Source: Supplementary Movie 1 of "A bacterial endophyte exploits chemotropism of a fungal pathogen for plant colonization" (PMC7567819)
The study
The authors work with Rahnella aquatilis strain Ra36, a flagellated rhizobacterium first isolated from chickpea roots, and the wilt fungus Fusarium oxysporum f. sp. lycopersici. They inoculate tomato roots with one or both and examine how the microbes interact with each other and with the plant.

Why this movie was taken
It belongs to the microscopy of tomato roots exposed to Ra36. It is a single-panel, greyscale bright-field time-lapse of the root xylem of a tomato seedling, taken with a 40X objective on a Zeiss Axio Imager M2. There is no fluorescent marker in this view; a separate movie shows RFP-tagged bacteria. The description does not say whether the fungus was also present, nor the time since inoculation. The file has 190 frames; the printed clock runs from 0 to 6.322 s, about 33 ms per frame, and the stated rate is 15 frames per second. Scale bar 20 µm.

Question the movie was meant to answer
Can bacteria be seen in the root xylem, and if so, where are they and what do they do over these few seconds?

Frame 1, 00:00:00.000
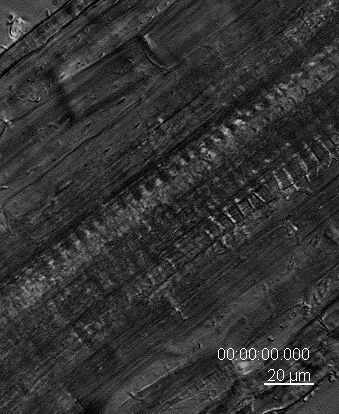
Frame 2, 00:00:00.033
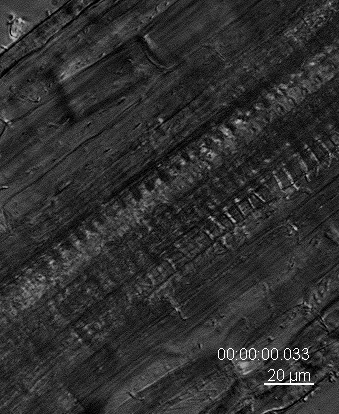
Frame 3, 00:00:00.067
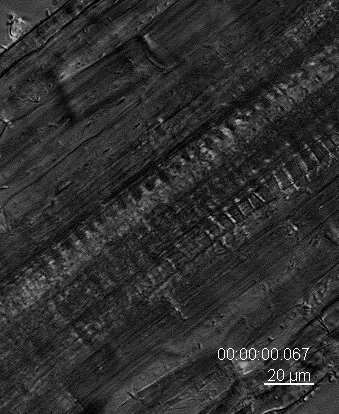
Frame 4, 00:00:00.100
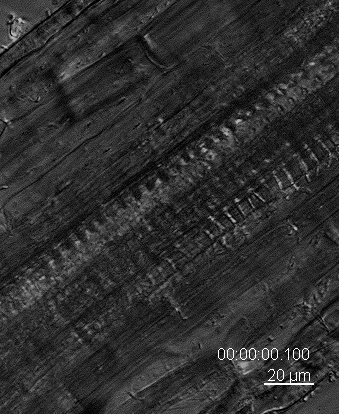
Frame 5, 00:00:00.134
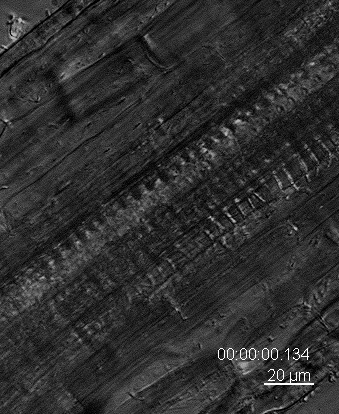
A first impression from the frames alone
Moving particles fill one xylem conduit while its immediate neighbour looks quiet. Frames: the coiled vessel's lumen rearranges throughout, in a band about 12 µm wide along the whole visible length (about 160 µm). The ladder bars and the ground between them stay steady, and the activity stops sharply at the vessel's side wall. Established: bacteria usually cannot cross intact pit membranes and reach new conduits through breaks, open ends or wall degradation. Inference: colonisation may be conduit by conduit, seeded by an entry point into one vessel, with side walls acting as barriers. The ladder element may instead be immature, air-filled, empty, or seen only at its wall.

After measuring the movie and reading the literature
Bacteria crowd one root water pipe, neighbour quiet
In one tomato root, fast-moving particles, very probably the inoculated bacteria, fill one water-conducting tube along its whole visible length while a ladder-patterned element a few micrometres away shows no detectable movement; the paper's own fluorescence picture shows a similar contrast, and why the neighbour is quiet cannot be told.

No test of cause was possible: there is no focal series, vitality stain, tracer dye, uninoculated root or long recording. What follows is one active conduit and one quiet element in one root.

A tomato root carries water in parallel tubes. In this movie one tube, with coil-like wall thickenings, seethes for 6.3 s while a ladder-thickened element a few micrometres away does not. The image hardly drifts. Frame-to-frame covariance is 5.42 ± 0.74 in the coil core and -0.004 ± 0.003 in the ladder, and all 10 core blocks exceed all 10 ladder blocks. My first vibration correction had used the ladder itself; refitting without it gave the same answer. Motion at 10% of the coil's amplitude would have been seen in 10 of 10 ladder blocks, at 5% in only 4 of 10. So the ladder has no comparable crowd in focus; it may still hold a few cells or cells at another depth.

The first reader's geometry does not hold. The active band is about 21 µm wide, and 12 µm fits only its bright core. On the ladder side activity fades over about 7 µm instead of stopping sharply. The strip between is partly active (0.098 ± 0.048, one block 0.44). It may be blur, the rest of the same tube, or a second colonised tube; transverse correlation did not decide.

In the core there is no net axial displacement, which argues against simple flow. That the particles are Ra36 is inferred from the caption. Movie 2 shows RFP in one band, but one flank is broad and the background is clipped to zero, so it cannot exclude a second filled tube or sparse cells nearby. It does not test the contrast.

Supplementary Fig. 1d does picture a similar contrast: one red tube beside an unlit thickened element. The text says only that Ra36 is in cortex and xylem vessels. Fig. 1c, Fig. 4 and Supplementary Fig. 3b do not resolve vessels.

That side walls act as barriers and colonisation goes conduit by conduit is untested. An immature, living, closed or air-filled ladder would look the same. The idea is familiar: in resistant tomato Ralstonia is confined to a few single vessels, and Xanthomonas moves freely inside Arabidopsis vessels.

Verdict: contrast real, stated geometry wrong, cause unknown. What is left as new is a live, side-on example in a protective bacterium, already pictured by the authors. Low interest.

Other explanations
1. The ladder plane in focus is only a wall, and bacteria lie deeper or are sparse. For: one focal plane; sensitivity limit 5-10% of coil amplitude applies only to in-focus motion. Against: unlit neighbour in Supplementary Fig. 1d, though that is one image with set contrast. About 20%.
2. The ladder is immature, alive or closed, making the contrast trivial. For: elements in one root mature at different times (established knowledge); no vitality test. Against: thickenings well formed, which does not prove it is empty. About 30% as the reason for quiet.
3. The ladder is air-filled. Roots were passed through 95% perfluorodecalin; untested. About 10%.
4. More than one conduit is colonised: shoulder and part of the dotted strip are a second tube. For: active shoulder 1.60 and strip 0.098, asymmetric flank in Movie 2, a dip in transverse correlation at the core-shoulder line at one spacing. Against: no dip at larger spacings; blur from the main tube could give the same. About 35%; it would weaken 'one conduit' but not 'ladder quiet'.
5. Vibration or compression. Vibration is real (ladder shift SD 0.06-0.07 px) but removing it leaves the contrast. Under 3%.
6. Flow of debris. No axial peak in the core; Movie 2 has a weak axial bias (peaks 1, 4, 6 px at lags 2-4), so drift there is not excluded. About 5%.
Items 2-4 can hold together with the best description.

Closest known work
Nearest: PMC7242079 (opened, passages). Ralstonia solanacearum in resistant tomato H7996 is 'confined to a few single xylem vessels', and vessel-to-vessel passage is a named bottleneck; it cites confinement to primary xylem in stems and roots. Same: single colonised vessels in tomato. Differs: pathogen, stem cross-sections, no movement. Left as new: only a live, side-on example with a beneficial Rahnella strain, from one root.
PMC3988059 (opened): Xanthomonas moves freely inside Arabidopsis xylem vessels, live; entry to the next compartment is treated as a separate step. Differs: pathogen, other plant.
PMC8331163 (opened): news summary; Xylella digests pit membranes to reach adjacent vessels.
PMC7238422 (opened): Ralstonia gains xylem by degrading protoxylem walls in Arabidopsis.
PMC9375544 (opened): E. coli in seedling roots; vascular signal in Bermuda grass only.
PMC7567819 (opened): source paper.

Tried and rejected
Temporal SD/mean map: dominated by dark pixels. Vibration correction fitted with the ladder included: partly circular, replaced by a check, with the same answer. Uncorrected ladder covariance is negative (-0.165) because of vibration. A local shift-and-gain fit inside the ladder gave -0.010 but is also fitted on the ladder, so it is secondary. 'Quiet strip 8 µm wide' and 'Movie 2 rules out a full neighbour': both withdrawn. Transverse correlation for one lumen or two: inconclusive. Movie 3 as a comparator: active pixels are mainly the hypha, with slower decorrelation than the vessel, so it does not support bacterial identity.

